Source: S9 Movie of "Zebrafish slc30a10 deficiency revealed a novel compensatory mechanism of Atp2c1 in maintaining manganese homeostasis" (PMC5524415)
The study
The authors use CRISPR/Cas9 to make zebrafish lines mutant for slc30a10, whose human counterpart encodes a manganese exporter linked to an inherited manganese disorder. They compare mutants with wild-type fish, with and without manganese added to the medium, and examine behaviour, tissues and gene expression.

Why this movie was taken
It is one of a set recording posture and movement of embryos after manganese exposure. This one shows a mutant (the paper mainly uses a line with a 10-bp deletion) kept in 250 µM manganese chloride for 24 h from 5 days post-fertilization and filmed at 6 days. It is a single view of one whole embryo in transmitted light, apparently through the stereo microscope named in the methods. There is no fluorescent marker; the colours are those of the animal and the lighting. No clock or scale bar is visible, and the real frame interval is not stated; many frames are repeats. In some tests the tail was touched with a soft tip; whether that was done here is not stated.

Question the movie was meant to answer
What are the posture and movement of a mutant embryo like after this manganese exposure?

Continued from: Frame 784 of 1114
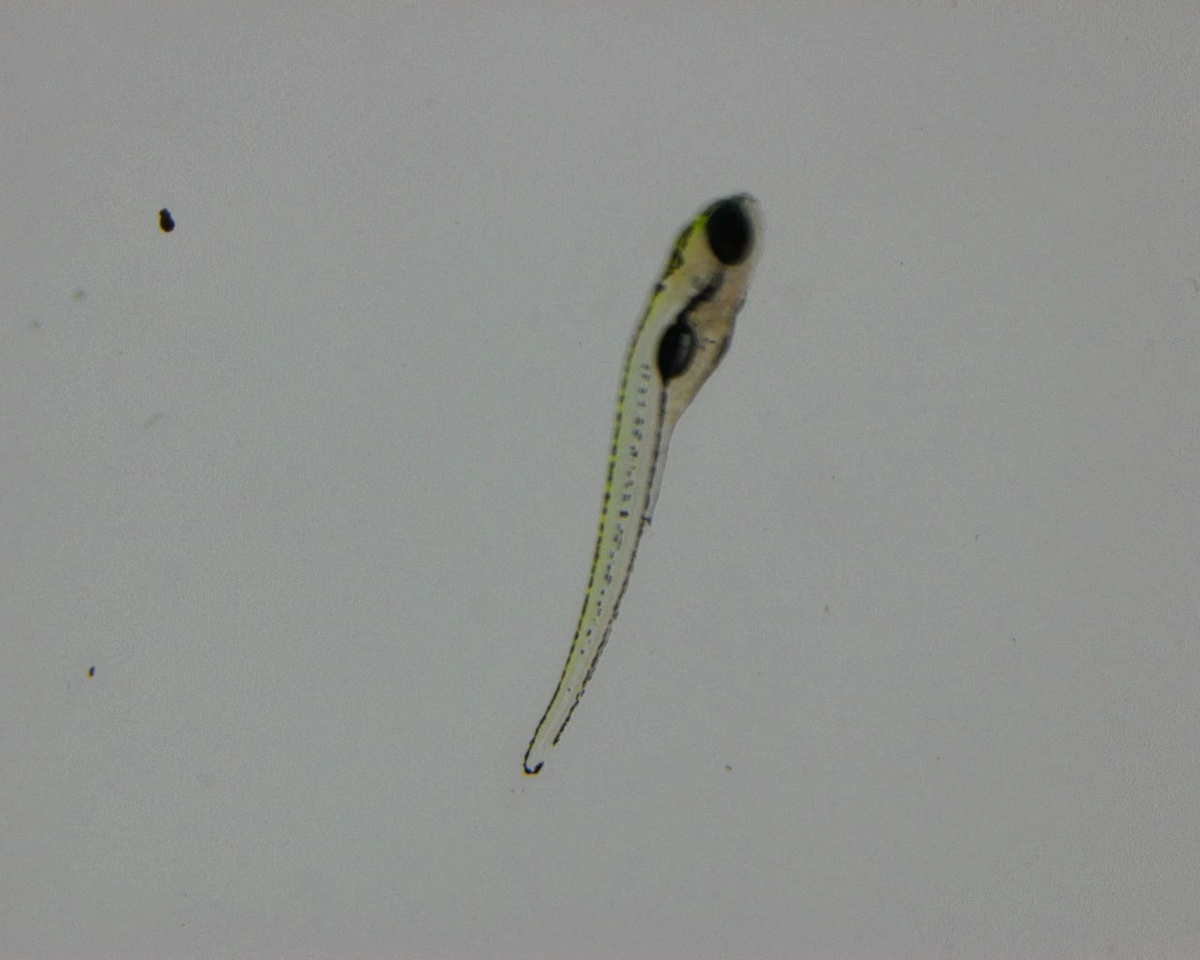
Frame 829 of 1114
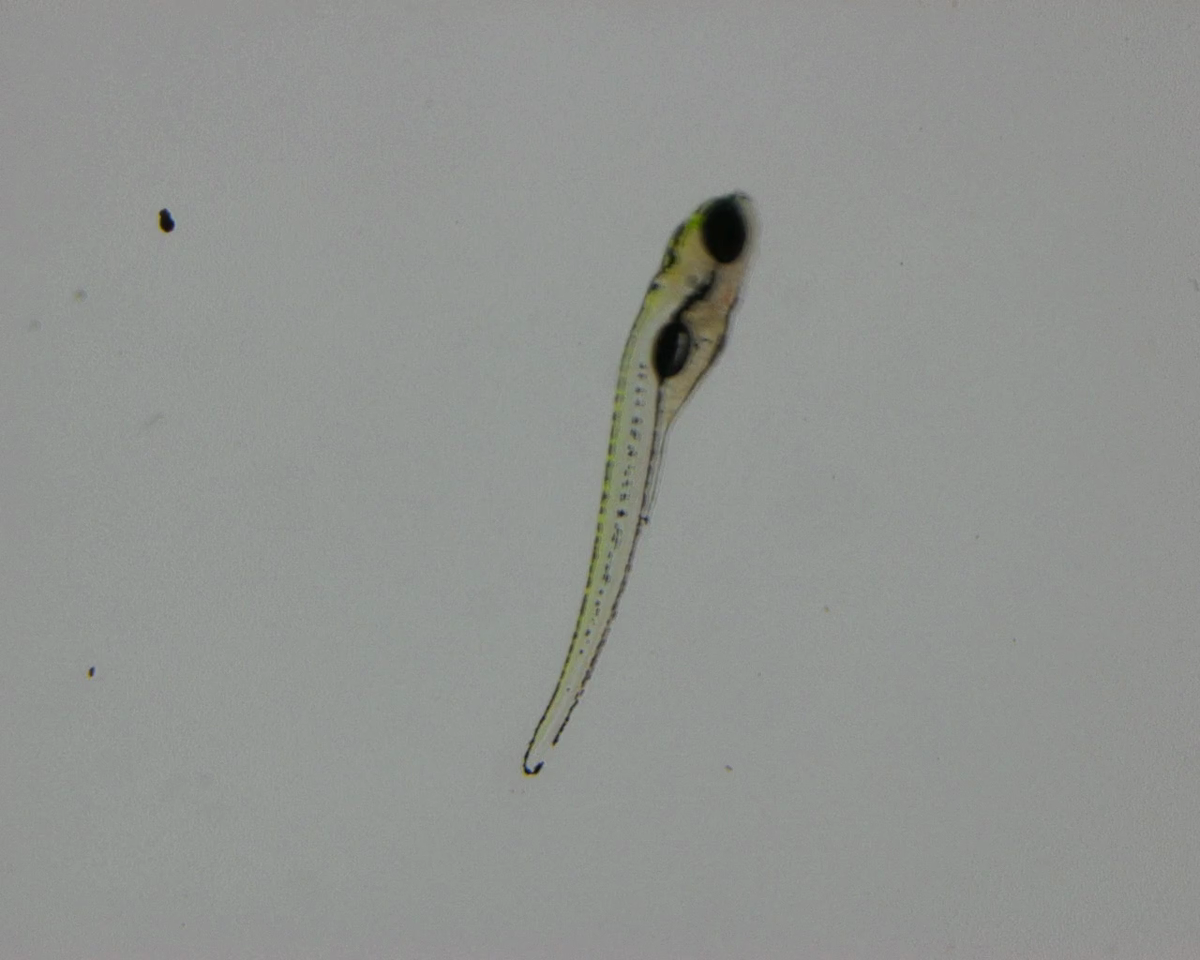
The larva goes through its longest agitated spell so far, still on its flank and without a swim bout or righting attempt. The head and front trunk jump toward the back, toward the belly and back again, ending about 9% of an eye's width nearer the back. Every picture in the interval is smeared along the front half, most at the head and little at the tail, while the tail tip and nearby particles stay sharp. The smear is wider than most of the net steps, so the head is moving to and fro faster than pictures are being taken.

Sustained small to-and-fro movement about a fixed tail is tremor-like. Weak, repeated firing of motor neurons to trunk or pectoral fin muscle would produce it; disturbed water acting on a poorly supported body is the main alternative. The closing of the melanophore pairs is part of the smear and no sign of a roll. None of this brings the back toward uppermost, so balance correction remains absent.

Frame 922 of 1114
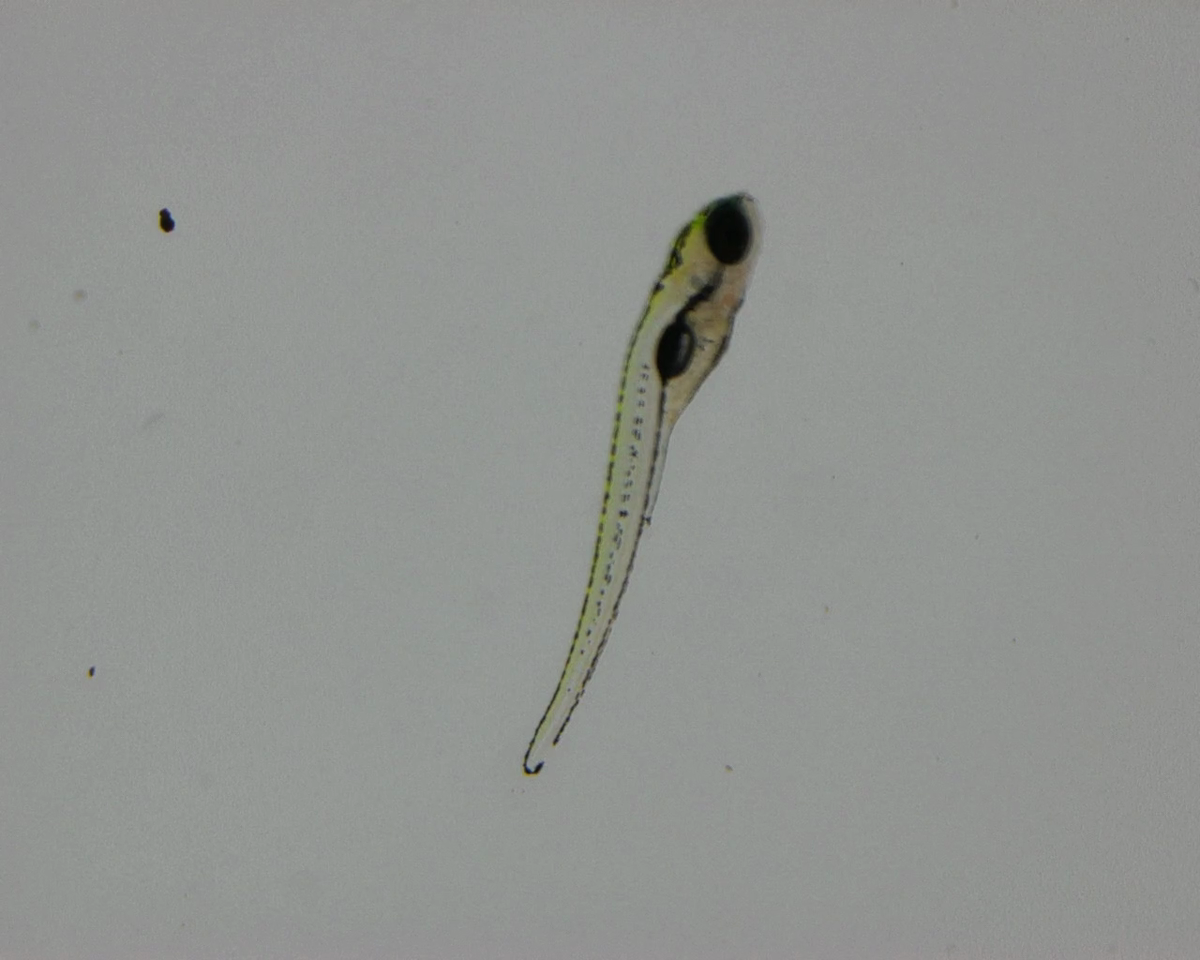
The larva's agitation peaks early in this interval with a jerk toward the back side and then fades, still without a swim bout or righting attempt. In one step the head shifts by about 8% of an eye's width, as far as in the first jerk, and the back stripe splits into parallel outlines with the widest smear so far. The front half then returns toward the belly side in uneven steps, ending about 6% belly-ward of where it began, while the outlines sharpen and the tail tip stays put.

The whole episode, from rising movement through a jerk to recovery, resembles a burst of tremor with a twitch inside it. That would need working motor neurons and muscle, so complete paralysis becomes less likely, although a disturbance of the water cannot be excluded. The larva ends in the same side-lying position, so neither its balance system nor its muscles restore an upright posture.

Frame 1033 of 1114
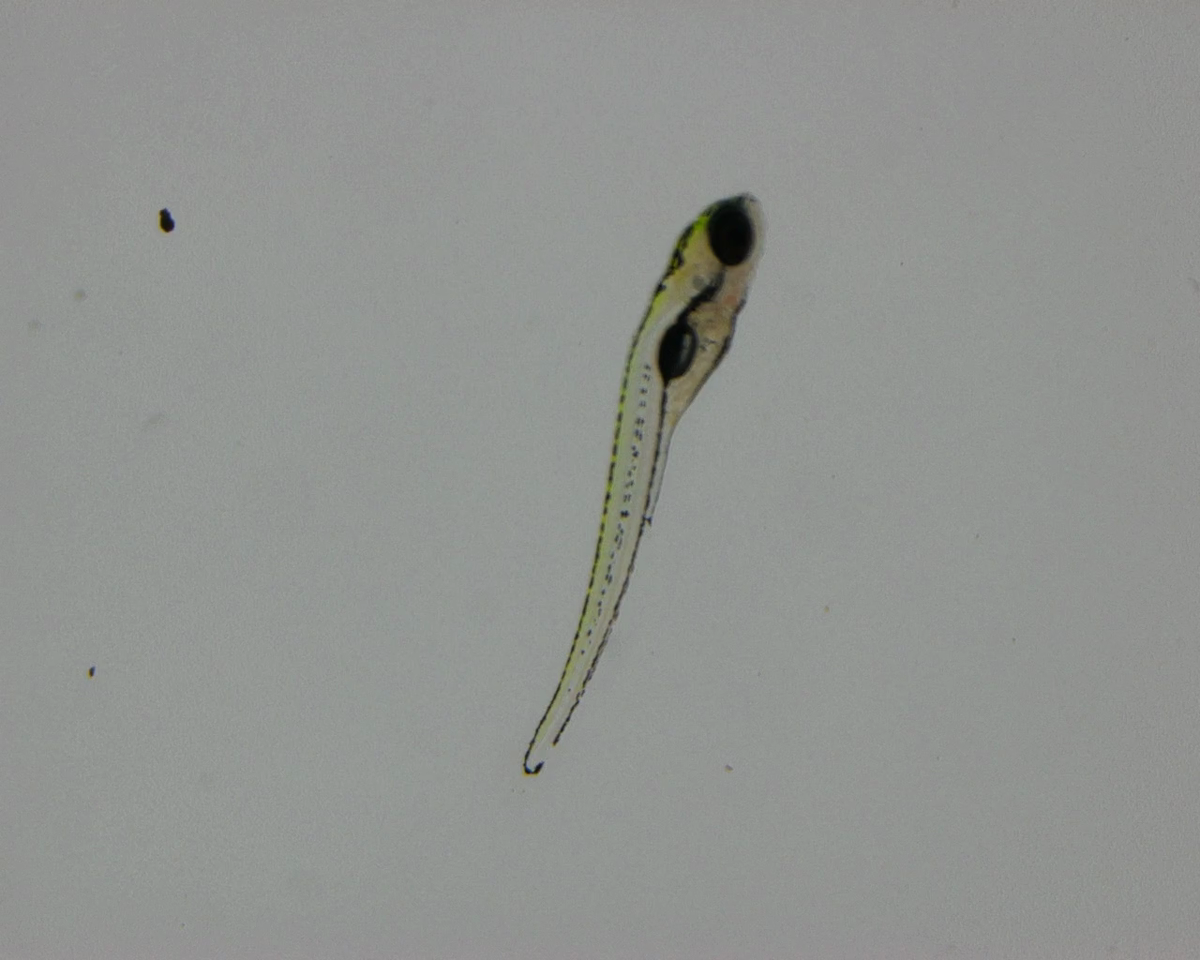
The larva, calmer and still on its flank, leans gradually further toward the belly side, with no jerk, swim bout or righting attempt. The eye ends about 6% of its width belly-ward, the swim bladder moves slightly less, and the tail tip stays fixed. The lean is not smooth: small steps forward and back ride on the slow trend, while the smear settles to a moderate level.

The smaller movement toward the tail is what a pivot about the resting tail would give. Slow water movement could carry the trend, with weak tremor-like muscle activity adding the flicks; weak sustained muscle tone also remains possible. The gut and trunk keep their shape and the tissue stays translucent, giving no sign of acute deterioration. The side-lying posture still goes uncorrected.

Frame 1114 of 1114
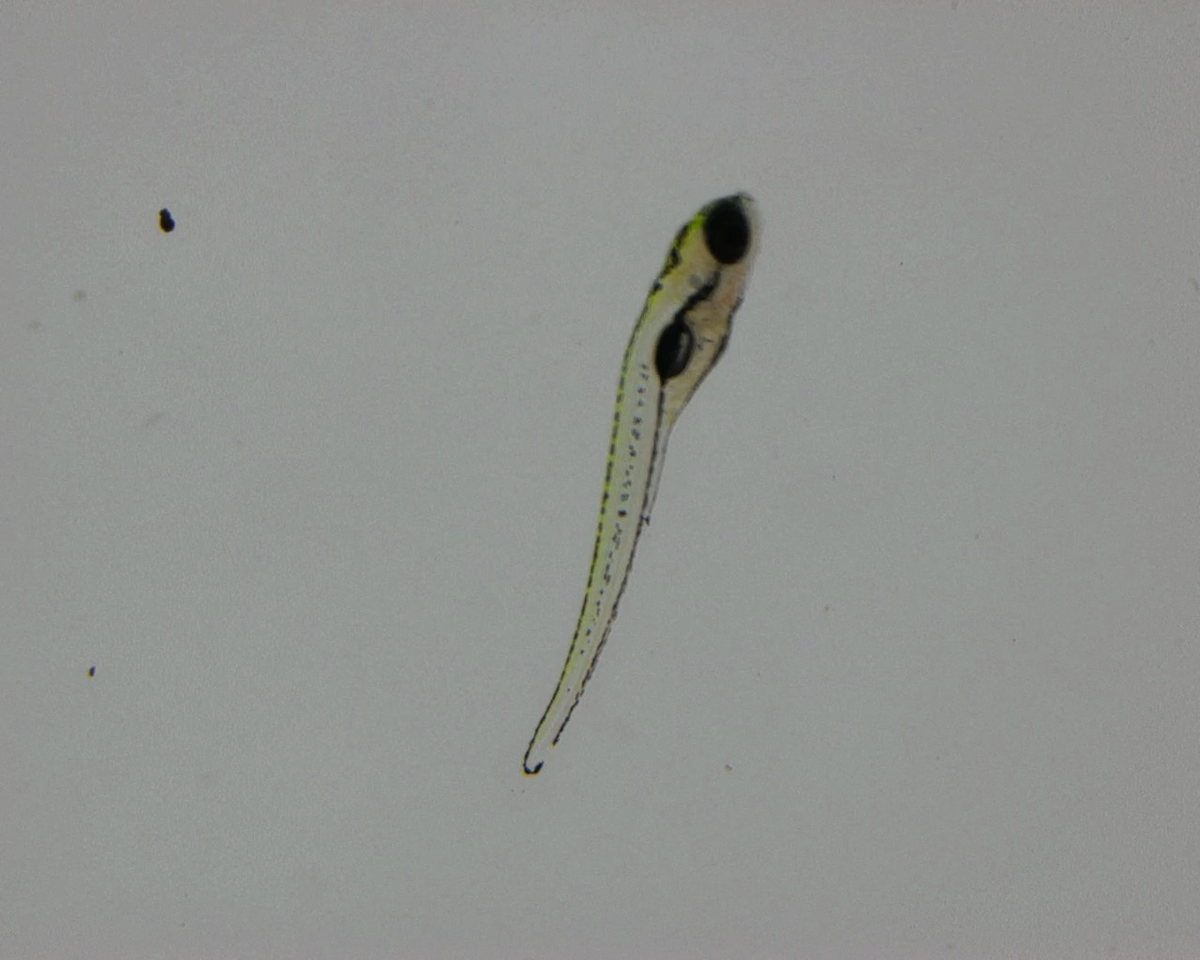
The larva ends the movie still on its flank, its last lean partly undone by steps toward the back side. The eye moves by about 7% of its width, the swim bladder about as far, while the tail tip stays fixed. One of these steps is smeared and the front trunk stays softer afterwards, so another weak twitch is possible, though water movement could do the same.

Throughout, this mutant shows no swim bout and no effective righting, despite an inflated swim bladder, a nearly straight trunk and translucent tissue. It is not motionless either: its front half makes tremor-like flicks about the tail, with jerks and a longer agitated spell among them. Balance sensing, central drive or muscle output is probably impaired. Complete paralysis is unlikely if these movements are muscular, but no touch is visible to test it. Attributing the posture to manganese, and to loss of Slc30a10, needs the untreated and wild-type comparisons.

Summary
In a larva at 6 days post-fertilization, vestibular signals normally keep the back uppermost; even without swimming, a slight body bend near the gas-filled swim bladder rights a rolled fish [PMC10006170]. In mammals SLC30A10 exports manganese from liver and gut cells [PMC11141921], so this mutant has probably accumulated the metal, though the movie does not measure it. The larva lies on its flank from frame 1 to 1114, without a swim bout or righting. It is not still: its front half flicks to and fro about a nearly fixed tail, usually by a few percent of an eye's width. Larger jerks go toward the back by 124, toward the belly by 193–205, and toward the back near 853, inside an agitated spell from about 785 to 887; the calmest stretch is about 283–317. Smear that fades toward the tail shows the head moving while single pictures were taken. This is tremor-like and probably muscular, but water movement is not excluded. The swim bladder stays inflated and the trunk translucent. The file holds only 99 distinct pictures; if it runs at the rate of the clocked companion movie S4, it lasts roughly 12 seconds.

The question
The mutant rests on its side with a nearly straight trunk, and does not right itself or swim; its movements are small flicks and a few jerks of the front half. Frames 1, 205, 418, 784 and 1114 show the same side-lying posture, and frames 124, 193 and 853 the clearest jerks. The movie answers the posture question clearly for this animal, assuming the view is from above. It answers the movement question partly: swimming bends point toward or away from the viewer, the clip is probably short, and no touch is visible. Companion movies supply comparisons: wild types after 250 µM manganese (S7) and unexposed mutants (S4) mostly rest back-uppermost, while several exposed mutants lie on their flanks (S8). That supports a joint effect of mutation and manganese, which this single animal could not show.

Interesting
1. The larva lies on its flank although its swim bladder is inflated. Failed inflation therefore does not explain the posture, and a sensory, central or neuromuscular fault is probable (moderate confidence). Wild-type larvae in much higher manganese also float on their sides, and that study blamed impaired mechanotransduction in neuromasts [PMC4213728], so hair cells are a candidate as well as the brain. Tilting the fish and recording eye and fin responses would test balance sensing; stimulating the spinal cord would test muscle output.

2. The head flicks about a nearly fixed tail, in bouts that come and go. Another exposed mutant lying on its flank (S10) was about five times steadier, and a companion movie captioned as tremor (S6) shows similar split outlines, so tremor is more likely than dish vibration (moderate to low confidence). S6 shows the same pattern of dish debris with the larva in nearly the same place but its back turned up, so it may be the same animal, although its caption gives 150 µM. High-speed filming with motor nerve recording, and an anaesthetized fish in the same dish, would separate muscle from water.

3. The tail keeps a slight bend toward the back throughout. This could be normal body shape, a consequence of resting on the dish, or sustained muscle tone, which would be notable because dystonia occurs in the human disorder (low confidence). Comparing the bend before and during anaesthesia, and in unexposed siblings, would show whether it depends on muscle activity or exposure.

